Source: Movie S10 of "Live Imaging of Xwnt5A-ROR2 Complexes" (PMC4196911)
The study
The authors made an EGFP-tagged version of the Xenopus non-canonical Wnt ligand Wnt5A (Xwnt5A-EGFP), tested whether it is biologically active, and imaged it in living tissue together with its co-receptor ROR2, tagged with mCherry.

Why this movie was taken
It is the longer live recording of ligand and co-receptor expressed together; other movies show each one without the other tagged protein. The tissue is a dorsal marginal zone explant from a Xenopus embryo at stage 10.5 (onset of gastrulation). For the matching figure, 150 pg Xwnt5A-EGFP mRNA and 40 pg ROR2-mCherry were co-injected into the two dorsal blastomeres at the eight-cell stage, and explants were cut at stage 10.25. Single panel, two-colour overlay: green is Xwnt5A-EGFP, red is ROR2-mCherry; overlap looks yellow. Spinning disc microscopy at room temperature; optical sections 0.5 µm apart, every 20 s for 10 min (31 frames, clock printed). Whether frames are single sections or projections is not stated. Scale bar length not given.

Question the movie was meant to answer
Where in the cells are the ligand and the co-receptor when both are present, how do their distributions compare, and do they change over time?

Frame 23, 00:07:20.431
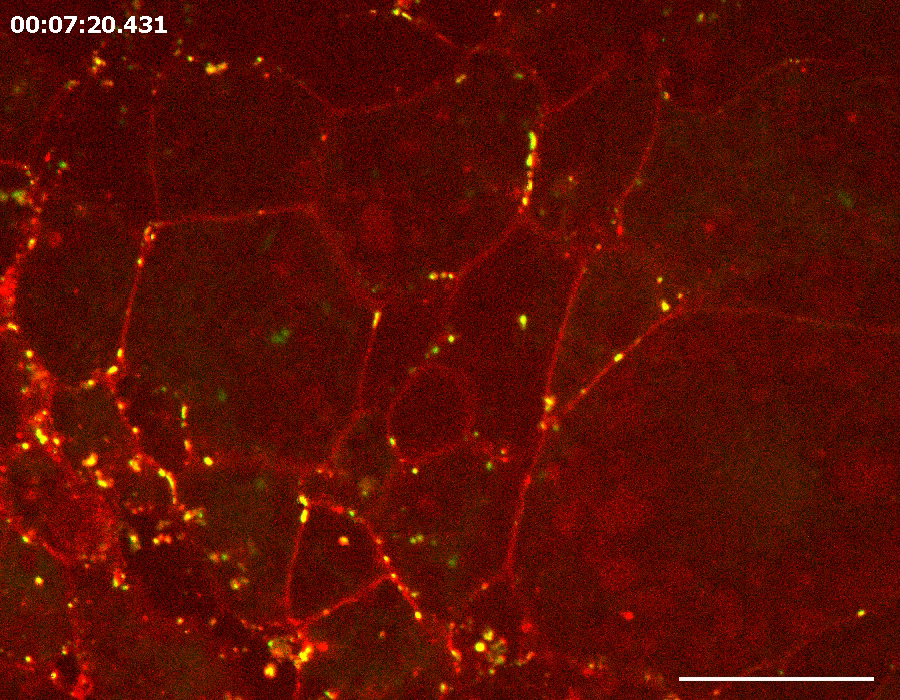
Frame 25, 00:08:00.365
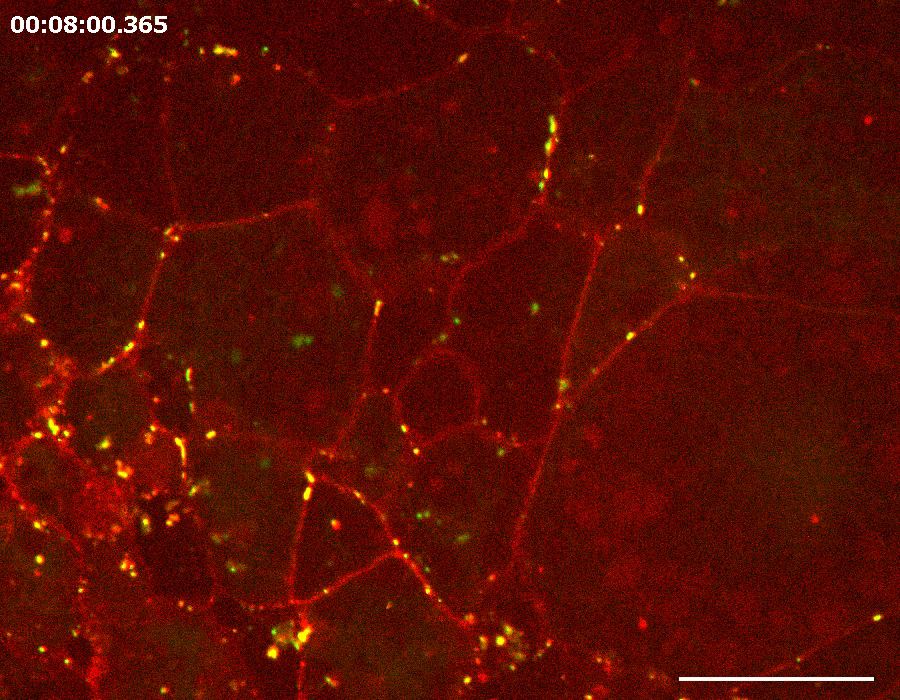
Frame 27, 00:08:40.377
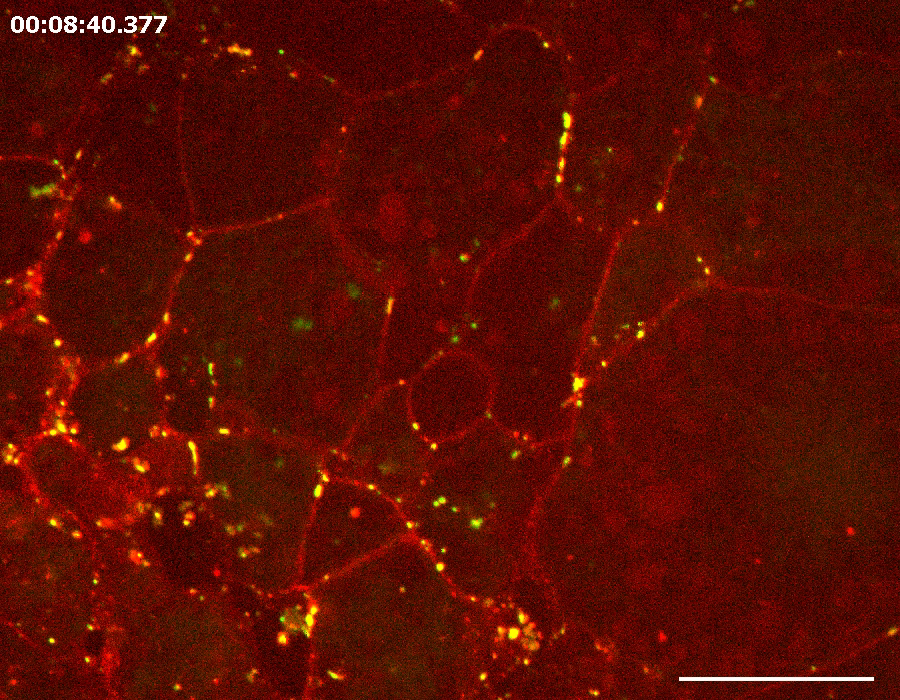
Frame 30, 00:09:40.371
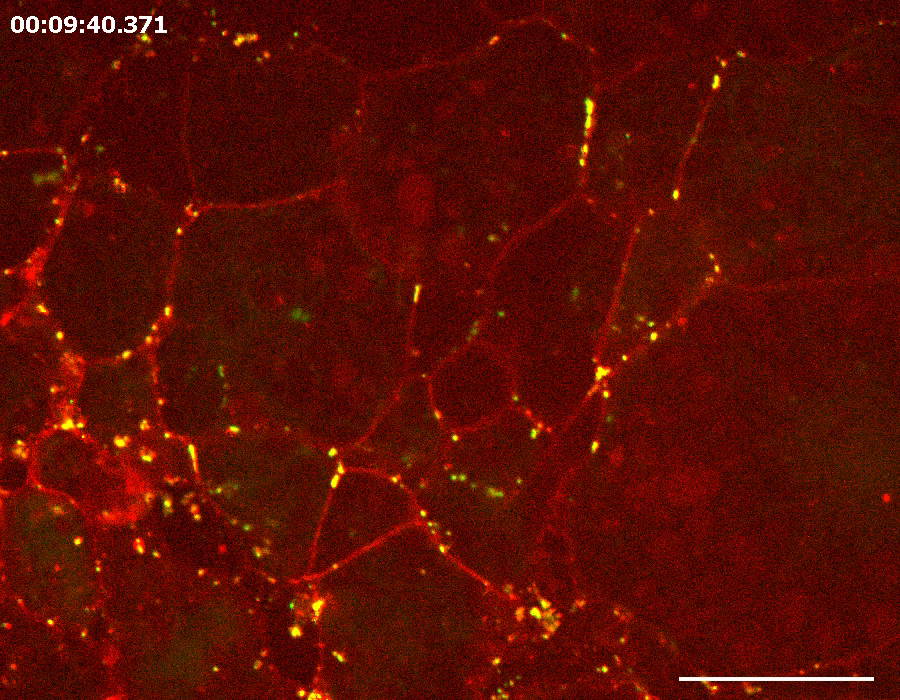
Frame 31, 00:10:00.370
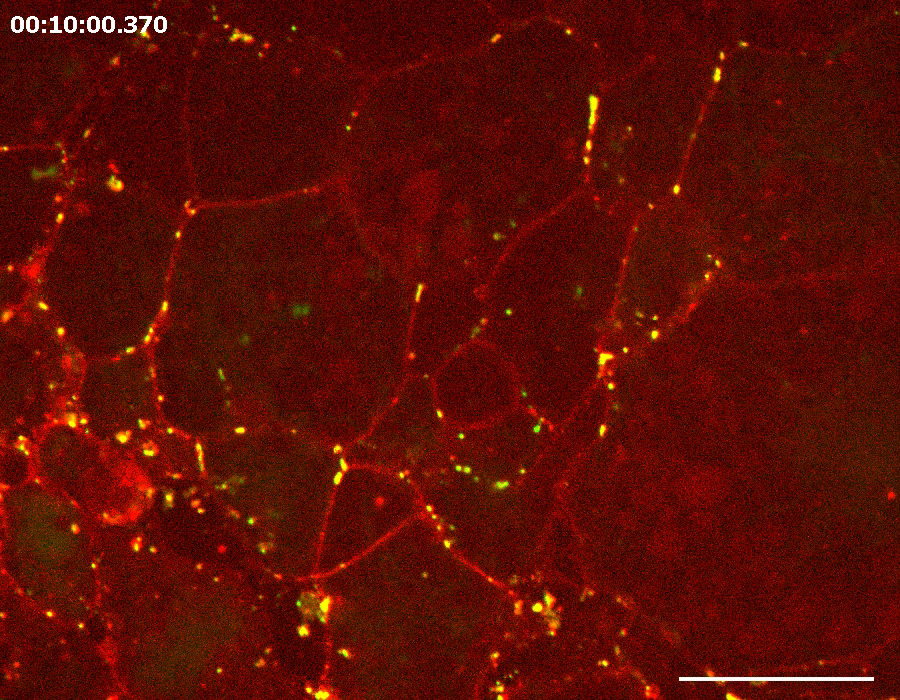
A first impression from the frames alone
Mixed ligand-receptor bodies sit in a region with almost no other label. Seen: several bright bodies carrying both proteins lie within or at the rim of a dark area that lacks the diffuse EGFP haze and clear ROR2 lining of expressing cells. Inference: if the dark area is a cell that inherited little mRNA, it should not contain much tagged ROR2, a transmembrane protein. Mixed bodies inside it would then imply transfer of receptor and ligand together from a neighbour, by protrusions, vesicles or trans-endocytosis. Known: Wnt-Ror2 complexes have been reported to pass between cells on signalling protrusions in zebrafish. If instead it is intercellular space, the bodies would be membrane fragments or debris. Either answer matters for how this ligand spreads, and the notes did not address it.

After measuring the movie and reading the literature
Tagged Wnt and receptor bodies in dark pocket
In one frog tissue movie, two or three bright bodies carrying both a tagged Wnt signal and its receptor sit in or beside a dark pocket that may be a gap between cells, and nothing in the movie shows another cell receiving them.

The test that would decide this, a membrane marker of a third colour in z-stacks, cannot be run on the file, and my substitute failed: image texture did not separate the dark pocket from a cell known to be there. What the pocket is remains inference.

What is seen is one pocket in one movie. In hand-placed boxes at three of three frames its green is 6-7, against 9-22 in nearby cells; its red is only 3-9 counts below the adjoining cell. Bodies carrying both Xwnt5A-EGFP and ROR2-mCherry lie in or beside it. By a fixed rule for dark surroundings, one body passes in 10 of 10 frames (22-31), a clump beside a second pocket in 10 of 10, and the other main body in only 1 of 10, although averaged pictures show dark on most sides of it. The two main bodies were followed for about 8.7 minutes. They shift less relative to each other than to neighbouring clusters, but the tracker was guided by eye.

I favour a space between cells, at about 60%. One patch becomes a row of patches bordered by several cells. The lining on the right is weaker than two ordinary junctions, as for a single labelled membrane. Gaps are known in Xenopus chordamesoderm. Several measurements go the other way or decide nothing. The left edge has no lining peak. The main patch shrinks, but the two patches together do not clearly do so, so a closing gap is not shown. Labelled cells elsewhere are equally dim in green. An unlabelled cell would also be bordered by a single labelled membrane.

Bodies with ROR2 and membrane marker but no tagged Wnt are present in Movie S3, five of five hand-picked, and in Fig 4B. They are not in gaps, so they show only that such bodies need no tagged ligand.

Neither of the two other movies with both proteins shows a clear copy; one corner of S6 is ambiguous. The paper reports stable mixed clusters in membrane and cytoplasm, not in gaps or unlabelled cells. Joint Wnt5b-Ror2 handover is established in zebrafish with marked receivers. What is left here is a possible frog example without donor, receiver or uptake. The bodies are real; transfer between cells is untested, and I rate the find low.

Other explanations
1. Poorly labelled cell that took up ligand and receptor from a neighbour, about 15%. For: one-sided lining; B1 and B2 move more with each other than with two nearby clusters. Against: no outline of its own, splits into a row of patches, no handover noticed by eye (handover was not tracked).
2. Bodies in labelled cells above or below, blurred or projected into the plane, about 20%. For: section or projection is not stated; B1's ring green is raised. Against: dark on most sides in averaged pictures.
3. Low-expressing cell making both proteins itself, about 4%. For: equally dim labelled cells exist. Against: weak or absent lining.
4. Shading or compression artefact, about 1%. Against: contrast is local and moves with the tissue.

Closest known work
Nearest, PMC10764289 (passages read): Wnt5b and Ror2 pass together to neighbours on cytonemes in zebrafish and PAC2 cells, with membrane marker and Ror2-knockout receivers. Same: ligand and receptor in joint bodies. Different: here no marked receiver and no handover. Left as new: only that such bodies lie in or beside one dark pocket in a Xenopus explant.
PMC10861091 (passages read): interstitial gaps in Xenopus chordamesoderm by electron microscopy; no Wnt.
PMC6821757 (passages read): Wnt5a/Ror2 clusters and endocytosis in Xenopus; no transfer in the passages read.
PMC10523461 (listing only): cytoneme spread of ROR2 from fibroblasts to gastric cancer cells.
PMC5719454 (listing only): Wnt8 puncta on the Xenopus cell surface.

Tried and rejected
Global dark threshold found only frame corners. Unguided tracking lost several bodies; replaced by waypoint-guided picking, which limits the steps it can report. Texture test failed its control. Low green as a mark of empty space failed: other labelled cells are as dim. My earlier reading that the pocket is closing was withdrawn: summed dark area does not clearly fall. Rings 'as dark as the pocket' was withdrawn: percentile against mean. Search for vesicle shedding in Xenopus gave nothing specific.

